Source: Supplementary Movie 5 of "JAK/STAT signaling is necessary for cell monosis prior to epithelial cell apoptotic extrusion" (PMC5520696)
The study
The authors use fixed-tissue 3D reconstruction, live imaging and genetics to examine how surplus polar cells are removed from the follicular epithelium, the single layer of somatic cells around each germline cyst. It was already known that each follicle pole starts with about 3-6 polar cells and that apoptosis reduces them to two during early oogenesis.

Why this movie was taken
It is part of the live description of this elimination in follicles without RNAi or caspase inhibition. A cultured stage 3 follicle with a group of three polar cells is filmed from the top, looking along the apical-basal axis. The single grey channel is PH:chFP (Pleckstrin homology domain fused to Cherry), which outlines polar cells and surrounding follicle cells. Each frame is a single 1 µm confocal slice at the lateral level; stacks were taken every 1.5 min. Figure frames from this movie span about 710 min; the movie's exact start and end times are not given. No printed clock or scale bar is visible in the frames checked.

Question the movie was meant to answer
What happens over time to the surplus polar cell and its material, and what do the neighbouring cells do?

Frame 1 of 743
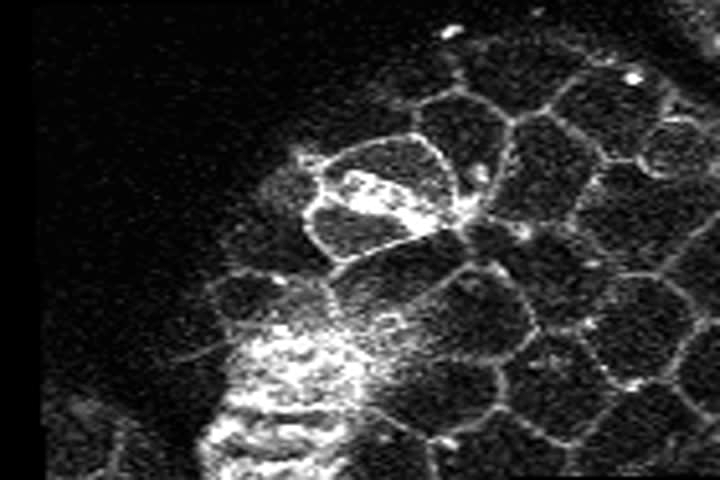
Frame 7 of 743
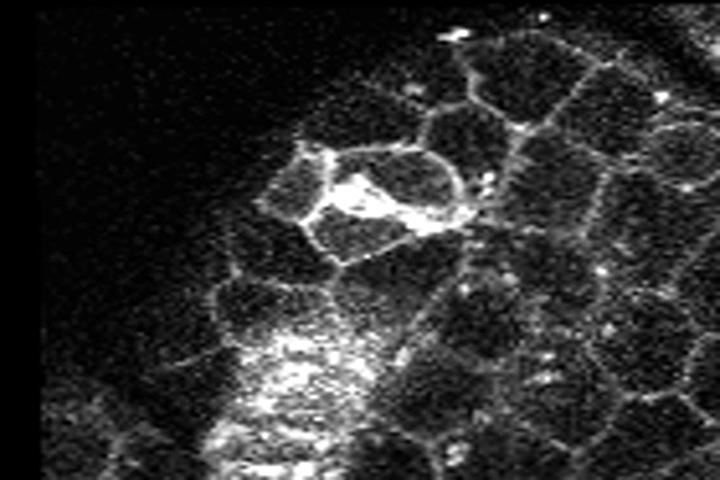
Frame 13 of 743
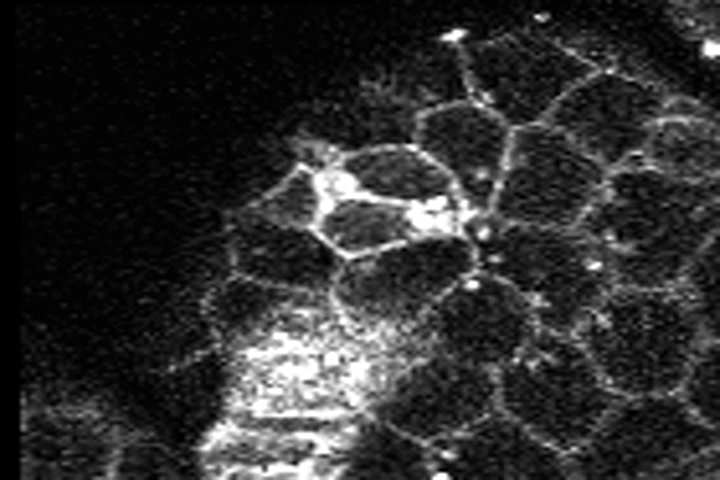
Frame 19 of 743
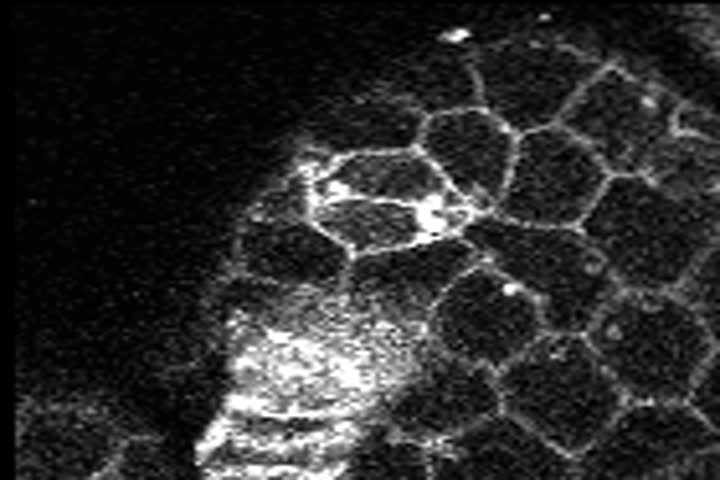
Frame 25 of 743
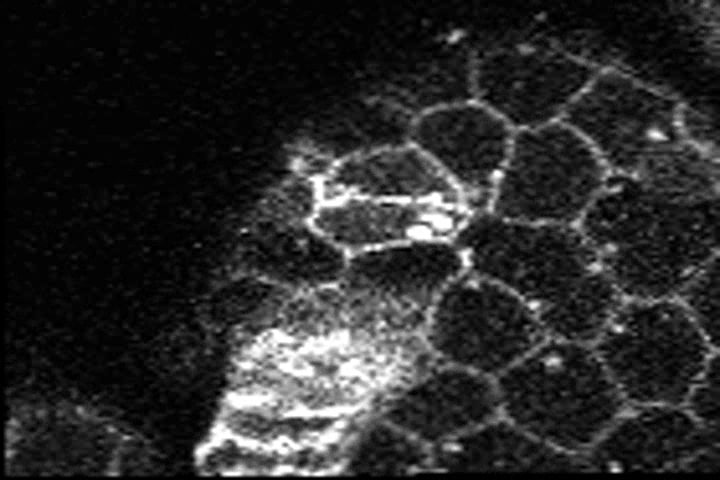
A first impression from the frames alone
The sisters zip together from the middle and split the surplus cell toward two opposite ends with different fates. Seen: the labelled strip is replaced by a sister-sister line by about frame 13, with one mass at each end. The outer mass shrinks as a body grows in or against a flanking follicle cell (from about frame 27). The inner mass breaks into separate bodies that stay with the pair for most of the movie. Inference: closing at the centre may cut the cell in two, so that one half is expelled to a follicle cell while the other is trapped. A cell squeezed out in one direction would not leave two residues. Which end holds the nucleus, and why the ends differ, is unexplained. A deeper connection between the masses cannot be excluded from one slice.

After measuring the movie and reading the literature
Dying cell leaves one way, not halved
In one filmed ovary follicle, a dying cell's bright remains move out mostly through one end, and the bright clump at the other end was already there about two hours earlier, so the clump is not evidence that the cell was cut in half.

What could not be tested comes first: this event has no full stack, nuclear marker or caspase label, so a deeper bridge and the owner of the inner mass stay open. Everything measured comes from one follicle.

A surplus polar cell dies while held between two sisters. The first reader saw its bright strip replaced by a line with a mass at each end, and inferred that the sisters cut it in two. The picture is partly right: the middle clears by about frames 9-21 and an upper body brightens after frame 27. But the outer mass only falls to about 40% and remains measurable to frame 107, and the upper corpse existed before this movie began.

Movie 5 starts mid-event. Its frames 1-43 match the last 29 time points of Movie 4, which therefore shows what came before. The inner mass is there in 127 of 127 time points, and is brighter than the outer end in 84 of 84 during the two hours before collapse. It keeps its place while the other mass drifts outward. After clearing, its bleaching-corrected signal is 2318-3547, against 2863-4151 before: no net gain. A mass that was there first cannot by itself show that a cell was cut in two.

Evidence against a clean one-way exit is real. The inner signal dips and then rises about 48% as the strip clears, and bodies in the dying cell touch the deposit. Some material may have joined it. The outer end had bright spots before death too (55 of 82 time points).

The source paper reports the main event: protuberances leave laterally and are engulfed. Fig. 4 shows the inner mass before sealing and both corpses on the outer side, and Fig. 5 follows the corpses. Fig. 6g'' and 6i,l show expelled and still-held bodies and several residues per group, so two residues need no cutting. The inner deposit is visible but not discussed in the passages read. Fixed groups in Fig. 1 and Supplementary Fig. 1 show no obvious equivalent, with other markers.

I put mostly outward exit beside a pre-existing deposit at 75%, a mixed outcome at 17%, and a true split at 5%. Seen: positions, timing and brightness in one slice. Untested: cause, composition, ownership and generality.

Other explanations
1. Closing sisters cut the cell into two halves with different fates. For: line with two end masses, frames 9-31; transient rise of inner signal. Against: inner mass predates death, stays put and shows no net gain. About 0.05.

2. Mixed: most leaves outward, a detectable part joins the older deposit. For: contact at time points 88-92 and the 48% rise. Against: after clearing the level is within or below its pre-death range. Not excluded; about 0.17.

3. Slice artefact: one continuous corpse passes out of and into view. For: single slice, changing focus. Against: the sister line is sharp while both masses are visible over many frames. Untestable without stacks; about 0.03.

4. The outer bodies come from another cell. Against: Movie 4 and Fig. 4e-h show protuberances at the outer end of the enveloped cell, described as continuous with it. Below 0.02.

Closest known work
PMC5520696 (source, opened) is the nearest: same follicle, lateral extrusion, fragmentation, engulfment and clearance. What is left beyond it: the inner bright deposit that predates death and outlasts the corpses is visible in its figures but not discussed in the passages I read. PMC5712531 (opened): no match for "polar cell". Listed only, not opened: PMC12632748 (C. elegans linker cell splitting), PMC4922577 (follicle-cell corpse processing), PMC7810754 (apoptotic extrusion mechanics).

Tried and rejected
Relative-threshold tracking of Movie 5 gave zeros before about frame 150 because the cut-off exceeded the 255 ceiling; replaced by a fixed cut-off of 200, which does detect the visible masses. That rerun overturned my earlier statement that the outer mass is nearly gone by frames 21-31. Raw bright area alone was affected by bleaching; normalised excess keeps the no-net-gain result but adds the transient 48% rise. Fixed cut-offs undercount late frames as the signal bleaches. First matching script printed nothing, replaced by a check. Centroid values at time points 107-109 are noisy (213.7, 254.5, 204.8 px).

